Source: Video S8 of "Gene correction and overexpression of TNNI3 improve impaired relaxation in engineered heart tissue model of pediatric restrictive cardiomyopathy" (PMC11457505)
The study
The authors made iPSCs from a child with restrictive cardiomyopathy carrying a heterozygous TNNI3 R170W mutation (troponin I3, a sarcomere protein). They study calcium and contraction in cardiomyocytes and engineered heart tissue from this line, a gene-corrected line, and a patient line with added normal TNNI3.

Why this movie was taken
To record calcium in cardiomyocytes from the patient line with added normal TNNI3 (tagged with EGFP; no green channel is shown). Sorted cardiomyocytes on a fibronectin-coated glass-bottom dish were loaded with Calbryte 590 AM (red, brighter when calcium rises) and electrically paced at 1 Hz. Single panel, confocal microscope, 25x oil objective, 37 °C. Frame interval and scale are not given; many frames in the file are repeats.

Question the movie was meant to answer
How does the calcium signal in these cells behave over time under 1 Hz pacing?

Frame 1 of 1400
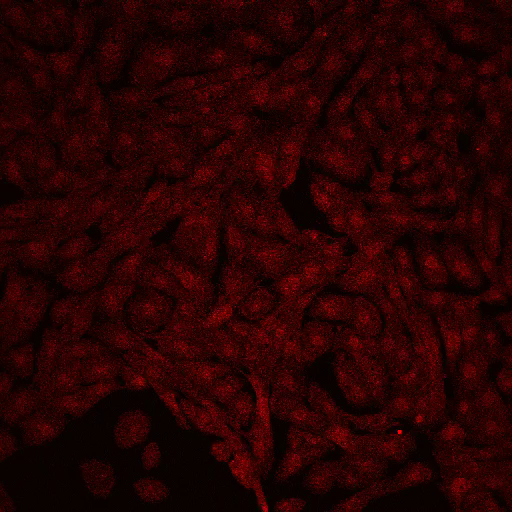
Cardiomyocytes made from the patient's iPSCs form a near-confluent sheet here, packed as elongated, locally aligned cells around a few gaps, with several rounded cells sitting apart in the largest bare area. In cardiomyocytes generally, each paced action potential opens L-type calcium channels, and the entering calcium triggers a larger release from the sarcoplasmic reticulum through ryanodine receptors. Calcium then binds troponin C, troponin I loosens its hold on the thin filament, and the cell contracts; SERCA and the sodium-calcium exchanger clear the calcium so that it can relax. The R170W mutation lies in troponin I, so it could impair relaxation directly at the filament and also change how much calcium the filament buffers. Pacing at 1 Hz asks whether cells given extra normal TNNI3 rise and recover fully with every beat.

The sheet is probably at rest between beats: Calbryte 590 is dim and fairly even across neighbouring cells, with no wavefront or single cell far above the rest. The modestly brighter spot in many cells is probably the nuclear region, where dye often gathers or the cell is thicker, so it need not mean higher calcium. One frame cannot establish the true diastolic level; that needs comparison with a transient.

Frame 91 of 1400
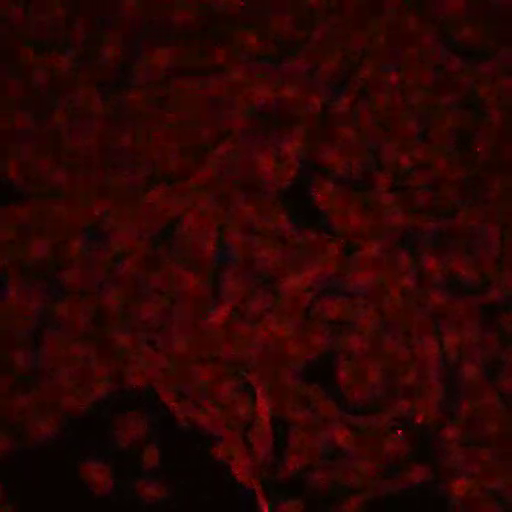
The cardiomyocytes fire one near-synchronous calcium transient and then recover, confirming that the first frame caught them at rest. Calbryte 590 stays low at first, then reaches about two-thirds of its full rise within two samples, climbs more slowly to a peak and falls more gradually to near its starting level. This asymmetry fits a fast, ryanodine receptor-dominated release followed by slower clearance, mostly by SERCA and the sodium-calcium exchanger. In the first sample of the rise, cells around the large gap are already bright while those farthest from it are still dark.

Three of the detached rounded cells brighten with the sheet, so they were probably excited directly by the pacing field, not through gap junctions. Peak signal differs between cells, with some near the central gap brightest, which could reflect release size or dye loading. The fourth detached cell starts a little later, climbs slowly while its neighbours are already falling, and still holds about a third of its gain now, suggesting slow release as well as slow removal there.

Most of the sheet thus recovers before another rise appears, but one beat without a stated frame interval gives no decay time in seconds, and it cannot show what the added troponin I does.

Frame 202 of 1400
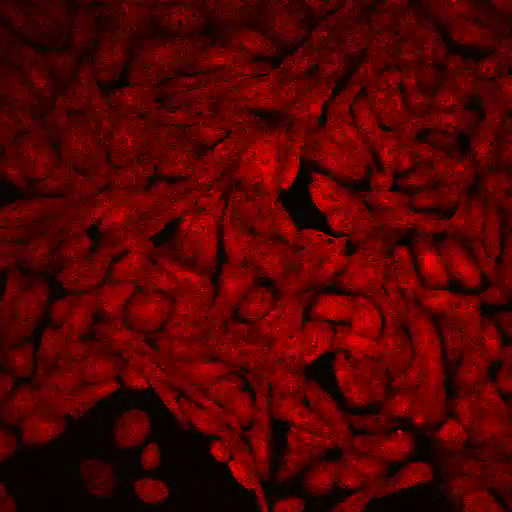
The cardiomyocytes complete a second transient, recover to near rest, and begin a third, so the sheet is cycling repeatedly between release and clearance. Calbryte 590 rises abruptly, fades over a longer stretch to a low level, then jumps across the sheet again. With diastole restored between beats, calcium removal appears to keep up here. The current signal is below the previous peak because it is sampled early in the upstroke, so this need not mean weaker release.

At both onsets, cells near the large gap light before those farthest from it, with a straight boundary across the whole field. A travelling wave could do this, but a pulse landing midway through a line-by-line scan is likelier, since isolated cells light too.

One detached cell stays dim through the whole second transient and is only beginning to brighten at the third. Its signal from the first beat was still fading when the second pulse arrived, so it probably missed that beat through long refractoriness, unless it follows its own slower rhythm.

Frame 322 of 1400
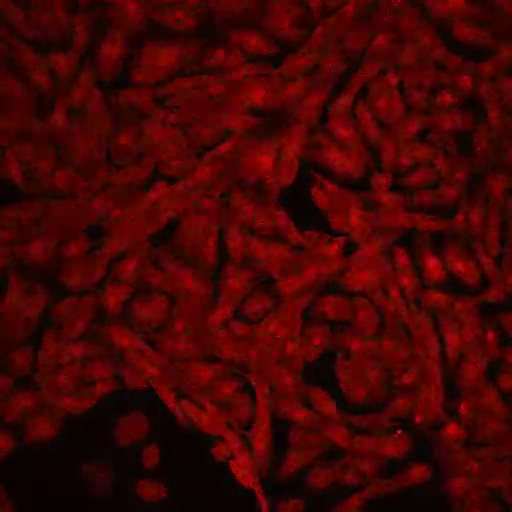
The cardiomyocytes finish clearing the third transient, hold a short diastole and fire a fourth, now already decaying. Calbryte 590 falls step by step to a low plateau, jumps to a high level, then drops well below it, so calcium removal again reaches near-baseline before the next release. The dimmer current frame is thus an early-decay sample, not a weaker beat.

During decay, compact, probably nuclear spots stand out from dimming cytoplasm, whereas at the peak the cells look more uniform. The spots fall later than the cytoplasm around them, as nuclear calcium does in other stem-cell-derived cardiomyocytes [PMC6466844], but they also persist at rest, so dye accumulation or thickness may contribute.

The fourth rise again starts nearer the large gap, but its straight boundary has shifted toward that gap since the second and third beats. A pulse arriving at a slightly different point of each scan would do this; a wave from a fixed site would not.

The odd detached cell does fire on the third beat: it climbs slowly, peaks while its neighbours decay, recovers, then stays dim through their fourth peak. It probably misses some pulses or beats on its own slower rhythm.

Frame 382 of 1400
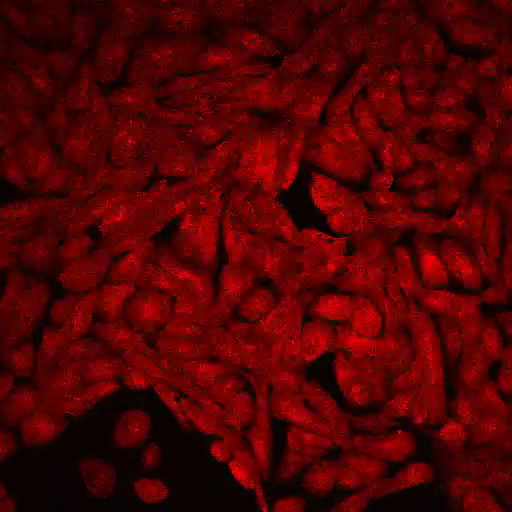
The cardiomyocytes clear the fourth transient, rest, then fire a fifth, so each release so far has been followed by recovery to near baseline. Calbryte 590 falls quickly at first, then levels off into a low diastole held for several samples before jumping across the sheet. A decay that slows as calcium drops is expected if SERCA and the sodium-calcium exchanger remove less per unit time at lower calcium. No extra rise appears in the sheet during this pause, so spontaneous sheet-wide release is not evident between beats.

The cells farthest from the large gap are dimmer than those near it, though they were comparable during the previous decay. They are probably caught earlier in their upstroke, which again fits a mid-scan pulse, though a wave is not excluded.

The odd detached cell now brightens with its neighbours. It may capture the pacing only intermittently, or its own rhythm may have coincided with this beat.

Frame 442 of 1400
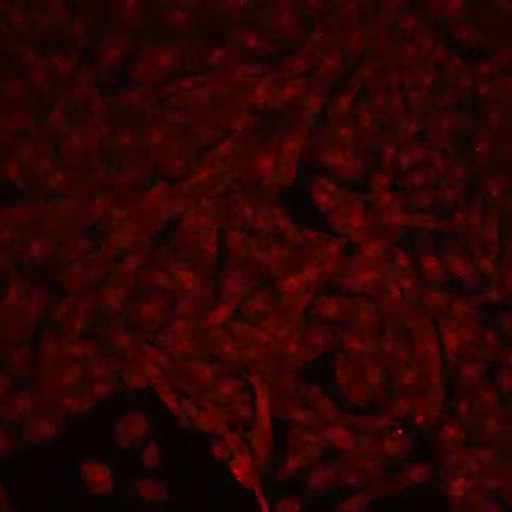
The cardiomyocytes complete their fifth release and clear it almost back to rest. Calbryte 590 is still rising at the start: after the abrupt jump it climbs more slowly to a rounded peak, then drops steeply before levelling off. The slower climb probably reflects continued release and calcium entry still outpacing removal, until SERCA and the sodium-calcium exchanger dominate. The fall is smooth, with no sheet-wide second rise. Cells farthest from the large gap catch up by the peak, supporting the view that they were caught earlier in their upstroke. Some along the gap's edge stay brighter late, suggesting slower clearance or a raised resting level.

The odd detached cell began to brighten with its neighbours, but it climbs more slowly, peaks as they decay and is still raised now. It has answered beats one, three and five and missed two and four, which favours a response to every second pulse, though an independent rhythm at about half the rate remains possible.

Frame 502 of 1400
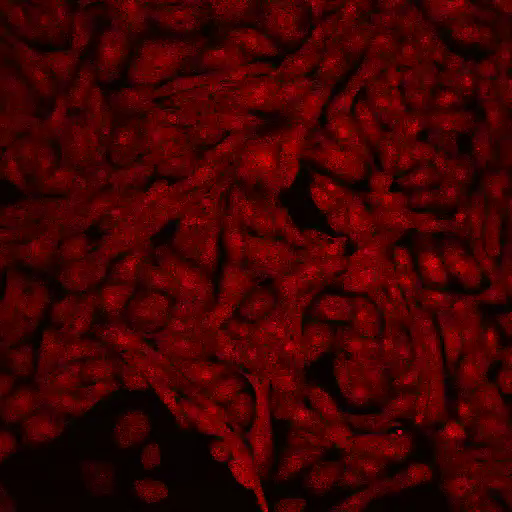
The cardiomyocytes rest, then fire a sixth transient with much the same course as the fifth: Calbryte 590 stays low, jumps, climbs more slowly to a rounded peak and now falls steeply. Release and clearance are thus reproducible from beat to beat, with no sign of diastolic calcium building up. As the signal falls, probable nuclear spots again emerge from the cytoplasm.

The rise once more begins around the large gap while the rest of the sheet is dark, but the boundary now lies closer to that gap than on any earlier beat. A wave from a fixed site should keep its place, so this steady shift favours a pulse arriving at different points of the scan.

The odd detached cell finishes its late decay while the sheet rests, then stays dim through the whole sixth peak and into this decay. Activity on beats one, three and five, and silence on two, four and six, suggests it answers alternate pulses, perhaps through long refractoriness, or beats on its own at about half the rate.

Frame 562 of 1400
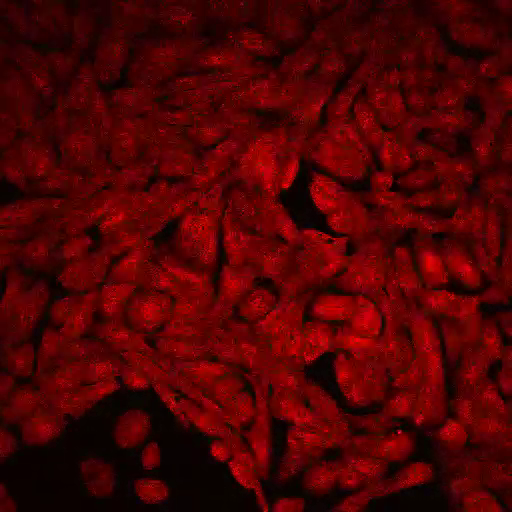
The cardiomyocytes clear the sixth transient, rest and fire a seventh, so release and recovery still follow each other reliably. Calbryte 590 drops over two samples, creeps down to a low diastole, then jumps to high signal in one step. Diastole remains quiet, with no sheet-wide release before the jump, and shows no obvious upward drift. As calcium rises, the cytoplasm brightens enough to mask many of the probable nuclear spots that stood out during decay, consistent with fast cytosolic release.

Cells farthest from the large gap are again dimmer at onset. Because the boundary has been moving from beat to beat, a pulse arriving at varying points of the scan still explains it better than a wave from a fixed site.

The odd detached cell stays dim through the sixth decay and diastole, then starts to brighten with the seventh beat, though less than its neighbours. This supports activity on about every second beat; whether it is answering alternate pulses or following its own half-rate rhythm remains unresolved.

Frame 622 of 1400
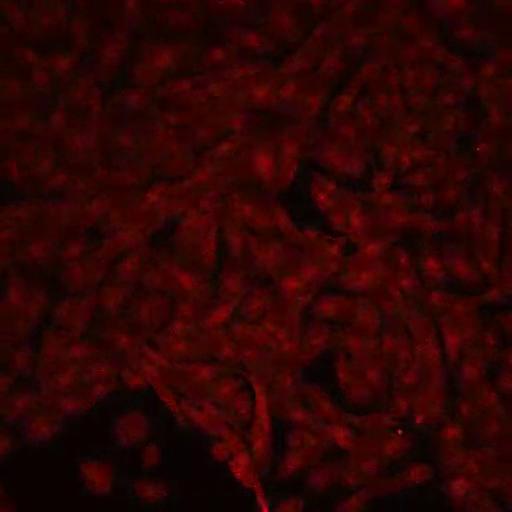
The cardiomyocytes complete their seventh release and clear most of it, following much the same course as on the fifth and sixth beats. Calbryte 590 climbs to a rounded peak, drops steeply and then tails off towards diastole, with probable nuclear spots emerging as cytosolic calcium falls. Cells farthest from the large gap again catch up by the peak, so they were still in their upstroke rather than releasing less.

The strand of cells along that gap's edge is no brighter than many neighbours at the peak but stands out now. Heavier dye loading alone would not readily explain this, so slower calcium removal or higher resting calcium is likelier.

The odd detached cell, which began to rise with the sheet, climbs for longer, peaks after it and remains raised, much as on beat five, after staying dim through beat six. Starting in step with the pulse each time it fires favours capture of every second pulse, perhaps through long refractoriness, although a coincidental half-rate rhythm is not excluded.

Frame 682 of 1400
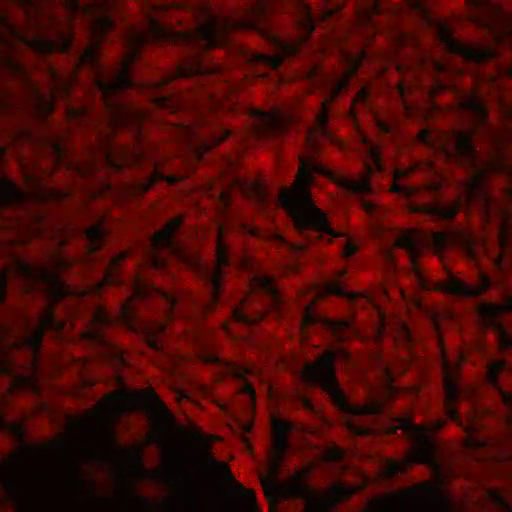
The cardiomyocytes finish clearing the seventh transient, rest, then fire an eighth with the same course as before. Calbryte 590 settles into a low diastole, jumps, climbs to a rounded peak, then falls to its current early-decay level. Release and removal therefore still balance from beat to beat, with no visible loss of amplitude or build-up of resting calcium.

The strand along the large gap's edge fades more gradually than its neighbours into diastole, then merges with them at the peak. That favours slower calcium removal there over a fixed excess of dye, though slightly raised resting calcium may contribute.

The odd detached cell finishes its late decay while the sheet rests and stays dim through the whole eighth rise and peak. Activity on odd-numbered beats and silence on even ones strengthens the case for 2:1 capture, probably because it remains refractory when every second pulse arrives; an independent rhythm at half the rate would need to stay closely matched to the pacing.

A second detached cell, the smaller one farther from the sheet, also fails on this beat after answering the first seven, while the other two brighten normally. A single dropout after reliable firing points to excitation or release that sits near threshold in an isolated cell.

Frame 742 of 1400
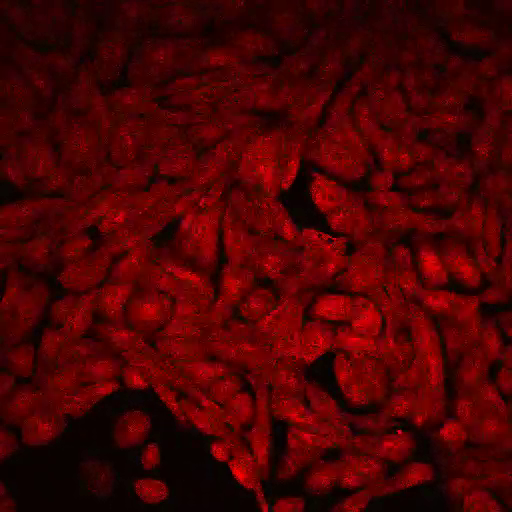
The cardiomyocytes clear the eighth transient, hold a quiet diastole and fire a ninth, so release and removal still match from beat to beat. Calbryte 590 falls over about three samples, flattens at a low level with no sheet-wide release, then jumps in one step. The cells farthest from the large gap are again much dimmer at onset, and signal grades up toward the gap in both the sheet and the isolated cells, which still fits a pulse arriving mid-scan.

A slender cell just inside the gap's edge remains brighter than its neighbours throughout diastole, then gains less than they do at the ninth rise. A signal that levels off rather than catching up points to raised resting calcium or heavier dye loading as well as slow removal. It could also be a less active cell.

The odd detached cell stays dim through the eighth decay, as 2:1 capture predicts, and has barely responded to the ninth beat so far. Its earlier odd-beat responses peaked late, so this does not yet count against that pattern.

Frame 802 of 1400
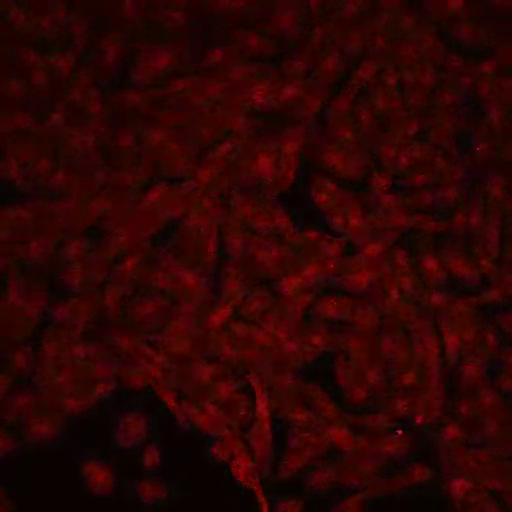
The cardiomyocytes complete their ninth release and clear it nearly to diastole. Calbryte 590 climbs to a rounded peak, drops steeply and then tails off, which fits removal slowing as cytosolic calcium declines. The cells farthest from the large gap largely catch up, so their dim onset was again an early upstroke. Probable nuclear spots re-emerge as the cytoplasm dims.

A pair of cells beside the small central gap is brighter than its neighbours at the peak and in early decay, yet falls on the same schedule as the sheet. That fits heavier dye loading or thicker cells, perhaps with slightly larger release, and full recovery. By contrast, the large gap's edge strand and the slender cell beside it stand out only as others dim, again favouring slow removal or raised resting calcium there.

The odd detached cell does answer the ninth beat: it starts about a sample after its neighbours, climbs more slowly, outshines the other detached cells during their decay and is still raised now. That meets the 2:1 capture prediction, though a closely matched half-rate rhythm remains possible. The smaller outer cell that failed on the eighth beat fires fully again.

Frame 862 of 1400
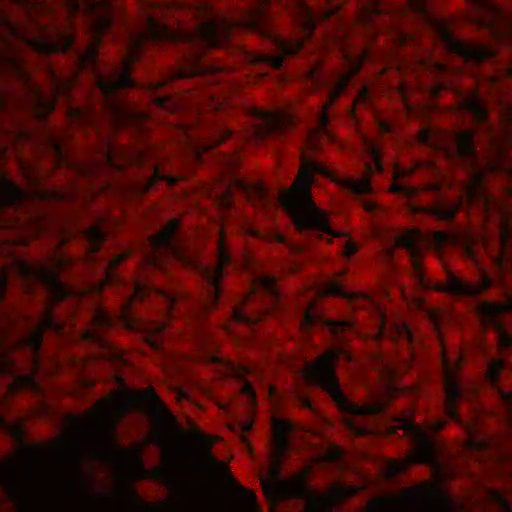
The cardiomyocytes finish clearing the ninth transient, rest quietly, then release calcium for the tenth time and are now in early decay. Calbryte 590 settles to a low diastole, jumps, climbs to a rounded peak, then falls, so amplitude and recovery still hold with no visible build-up of resting calcium. Cells farthest from the large gap start dim but catch up by the peak, again fitting an early upstroke caught mid-scan.

The bright pair beside the small central gap stands out again at the peak and into early decay. It rises and falls in proportion with the sheet, so heavier dye loading or thickness probably explains most of the difference.

The odd detached cell loses its ninth-beat signal before this rise, then stays dim while all three other detached cells peak, as the every-second-beat pattern predicts. Calcium alone cannot show whether it fails to fire electrically, as in 2:1 capture, or fires but releases little calcium on alternate beats, a form of calcium alternans. The lack of even a small rise on silent beats, and the long transients between them, probably favour failed capture.

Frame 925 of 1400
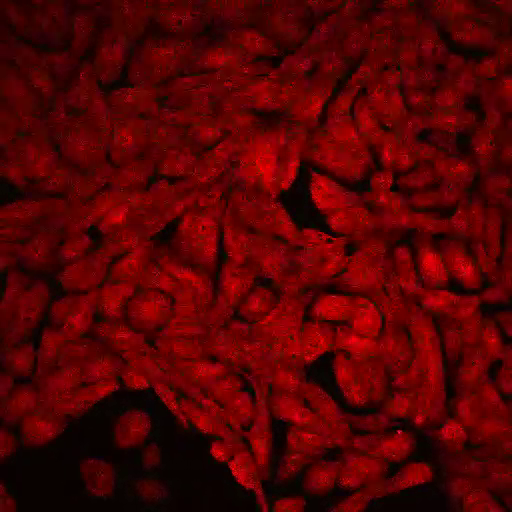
The cardiomyocytes clear their tenth transient, rest and release calcium an eleventh time, so they still recover fully enough to follow the pacing beat after beat. Calbryte 590 drops steeply, slows as it nears diastole, holds a low level with no sheet-wide release, then jumps in one step. The cells farthest from the large gap again lag in brightness, though less than at some earlier onsets, as expected if the pulse lands at varying points of the scan.

The large gap's edge strand again fades more slowly than the sheet, consistent with slower removal or raised resting calcium.

The odd detached cell stays dim through the tenth decay and diastole, then rises with the eleventh beat, as 2:1 behaviour predicts. It is already brighter in this onset frame than it was in the ninth, because this frame falls about one sample later in the upstroke; it started together with the sheet. Two smaller detached cells beside it are still dim after firing on the tenth beat. The outer one failed once before, on the eighth, so both may be missing this pulse.

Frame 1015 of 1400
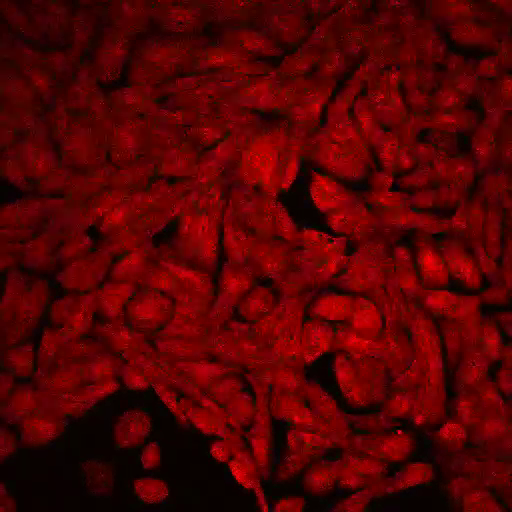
The cardiomyocytes complete their eleventh release, clear it, rest and fire a twelfth, so the sheet still follows the pacing without visible loss of release or rise in resting calcium. Calbryte 590 peaks, drops steeply, settles into a quiet diastole and jumps again. The large gap's edge strand again fades more slowly than the sheet.

The odd detached cell is brightest as the sheet decays, recovers, then stays dim at the twelfth onset, as its every-second-beat pattern predicts. The two smaller detached cells do the reverse: they stay dim throughout the eleventh transient, then light strongly with the twelfth. Unlike the odd cell, they do not alternate as a habit: both answered the ninth and tenth beats, the outer one had failed only on the eighth, and this is the inner one's first miss. Occasional dropouts under pulses that the fourth detached cell always answers point to marginal excitability or release in each cell, not to missing pulses. Without neighbours to share current, an isolated cell that falls just short of threshold has no partner to fire it.

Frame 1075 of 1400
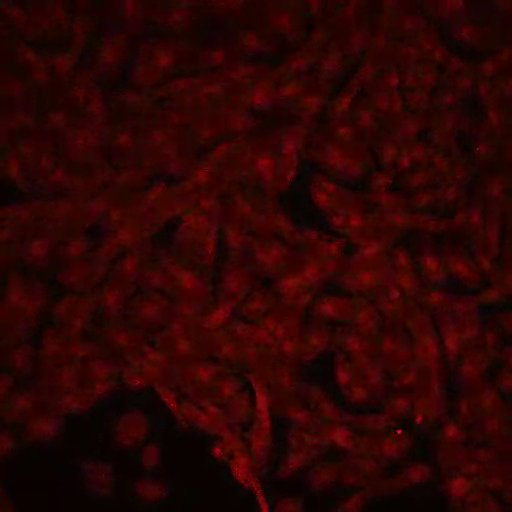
The cardiomyocytes complete their twelfth release and clear it nearly to diastole, so the sheet still recovers between paced beats. Calbryte 590 rises a little further to a peak, falls noticeably, then flattens as removal slows at lower calcium, with no sheet-wide second rise. The cells farthest from the large gap brighten most after onset, again fitting an upstroke caught early, and probable nuclear spots reappear as the cytoplasm dims.

The strand along the large gap's edge and the slender cell beside it blend in at the peak but are now the brightest cells, which again favours slow removal or raised resting calcium there.

The odd detached cell stays dim through the whole twelfth transient, so its every-second-beat pattern holds. Its two smaller neighbours instead peak and decay with the sheet, without the odd cell's slow climb. They evidently clear calcium well once they respond, so slow removal is an unlikely reason for their missed eleventh beat; failed excitation or failed release remain possible.

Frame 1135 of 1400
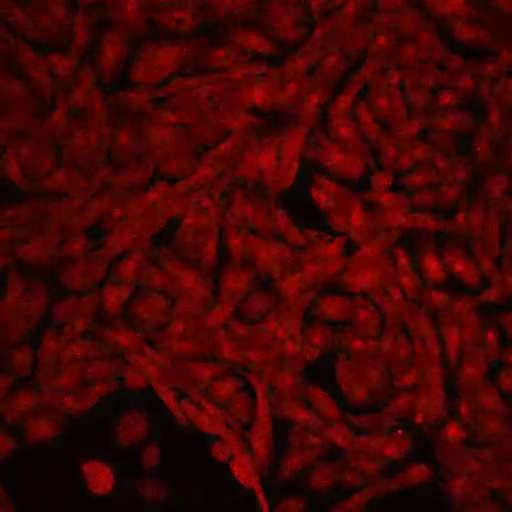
The cardiomyocytes finish clearing the twelfth transient, rest briefly and release calcium for the thirteenth time, so the sheet still follows the pacing with full recovery. Calbryte 590 settles to a low, quiet diastole, jumps, climbs to a peak comparable with earlier beats, then falls and is now well into decay. The bright pair beside the small central gap again stands out at the peak and into decay, in proportion with the sheet, as heavier dye loading or thickness would predict.

The odd detached cell answers this beat as 2:1 behaviour predicts: it starts about with the sheet, climbs more slowly, then outshines its neighbours as they decay. The smaller detached cell farther from the sheet stays dim throughout, its third failure after beats eight and eleven. The other small cell gives a full-sized transient and is already decaying with the sheet, so the two small cells do not fail together. Separate failures under shared pulses still favour a cell-specific limit on excitation or release.

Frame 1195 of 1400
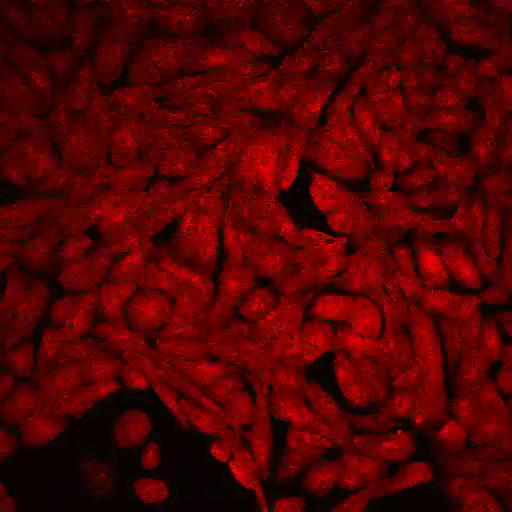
The cardiomyocytes finish clearing the thirteenth transient, rest and release calcium a fourteenth time, so removal still keeps pace with release. Calbryte 590 falls quickly, flattens into a low diastole with no sheet-wide release, then jumps in one step. The cells farthest from the large gap are again dimmest at onset, in keeping with a pulse landing mid-scan. The slender cell by the gap's edge again outlasts most of the sheet during decay, as slow removal or raised resting calcium would predict.

The odd detached cell loses its thirteenth-beat signal and stays dim now, while the small cell farther from the sheet lights strongly after staying dim through beat thirteen. It has gone off-on-off-on over beats eleven to fourteen, which resembles 2:1 behaviour in opposite phase, but it answered both the ninth and tenth, so the alternation is not fixed. The other small cell fires fully again and has missed only beat eleven. Both tend to respond fully or not at all, which fits failed excitation better than graded calcium alternans. Because all three receive the same pulses, the limit probably lies in each cell's excitability or release recovery.

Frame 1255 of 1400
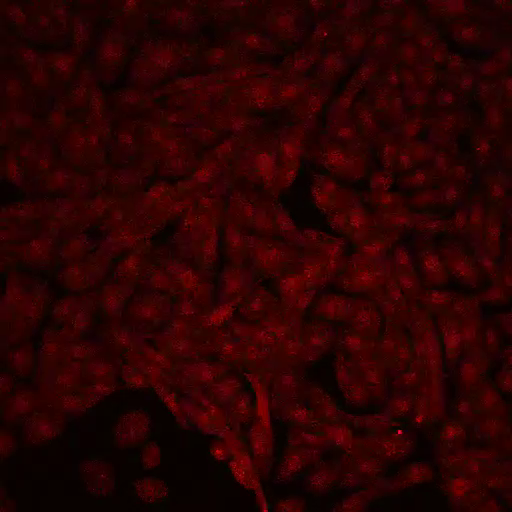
The cardiomyocytes complete their fourteenth release and clear it almost to diastole, so late in the recording removal still keeps up with 1 Hz pacing. Calbryte 590 rises a little further to a peak, then falls in diminishing steps with no sheet-wide second rise, as expected when SERCA and the sodium-calcium exchanger work on ever less cytosolic calcium. The cells farthest from the large gap again catch up by the peak. The bright pair near the small central gap falls on the same schedule as its neighbours, so its extra brightness at the peak need not mean longer release. The slender cell and edge strand still stand out, as slow removal or raised resting calcium would predict.

The odd detached cell stays dim throughout, extending its silence on even beats, while both small cells peak and decay with the sheet. The outer small cell falls back almost to the level it held through its missed thirteenth beat, suggesting that responding cells return close to true rest.

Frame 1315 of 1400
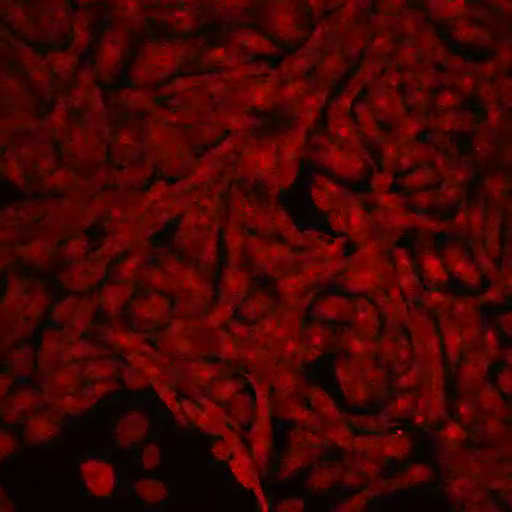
The cardiomyocytes finish clearing the fourteenth transient, rest quietly, then release calcium for the fifteenth time and are now partway through removing it. Calbryte 590 creeps down to diastole, jumps, climbs to a peak much like earlier ones, then falls step by step, so neither loss of release nor build-up of resting calcium is evident this late. The cells farthest from the large gap again catch up after a dim onset, and the bright pair near the small central gap still stands out, in proportion with the sheet.

The odd detached cell answers again on an odd beat. It is dim at onset, starts a few samples after its neighbours, brightens as the sheet peaks and now outshines the other detached cells as they decay. This fits 2:1 capture with a slow and here slightly late response. Both smaller detached cells also fire fully on this beat, so the outer one has broken its recent every-second-beat run. Their failures are probably intermittent, as might happen if excitation or release is only marginally reliable there.

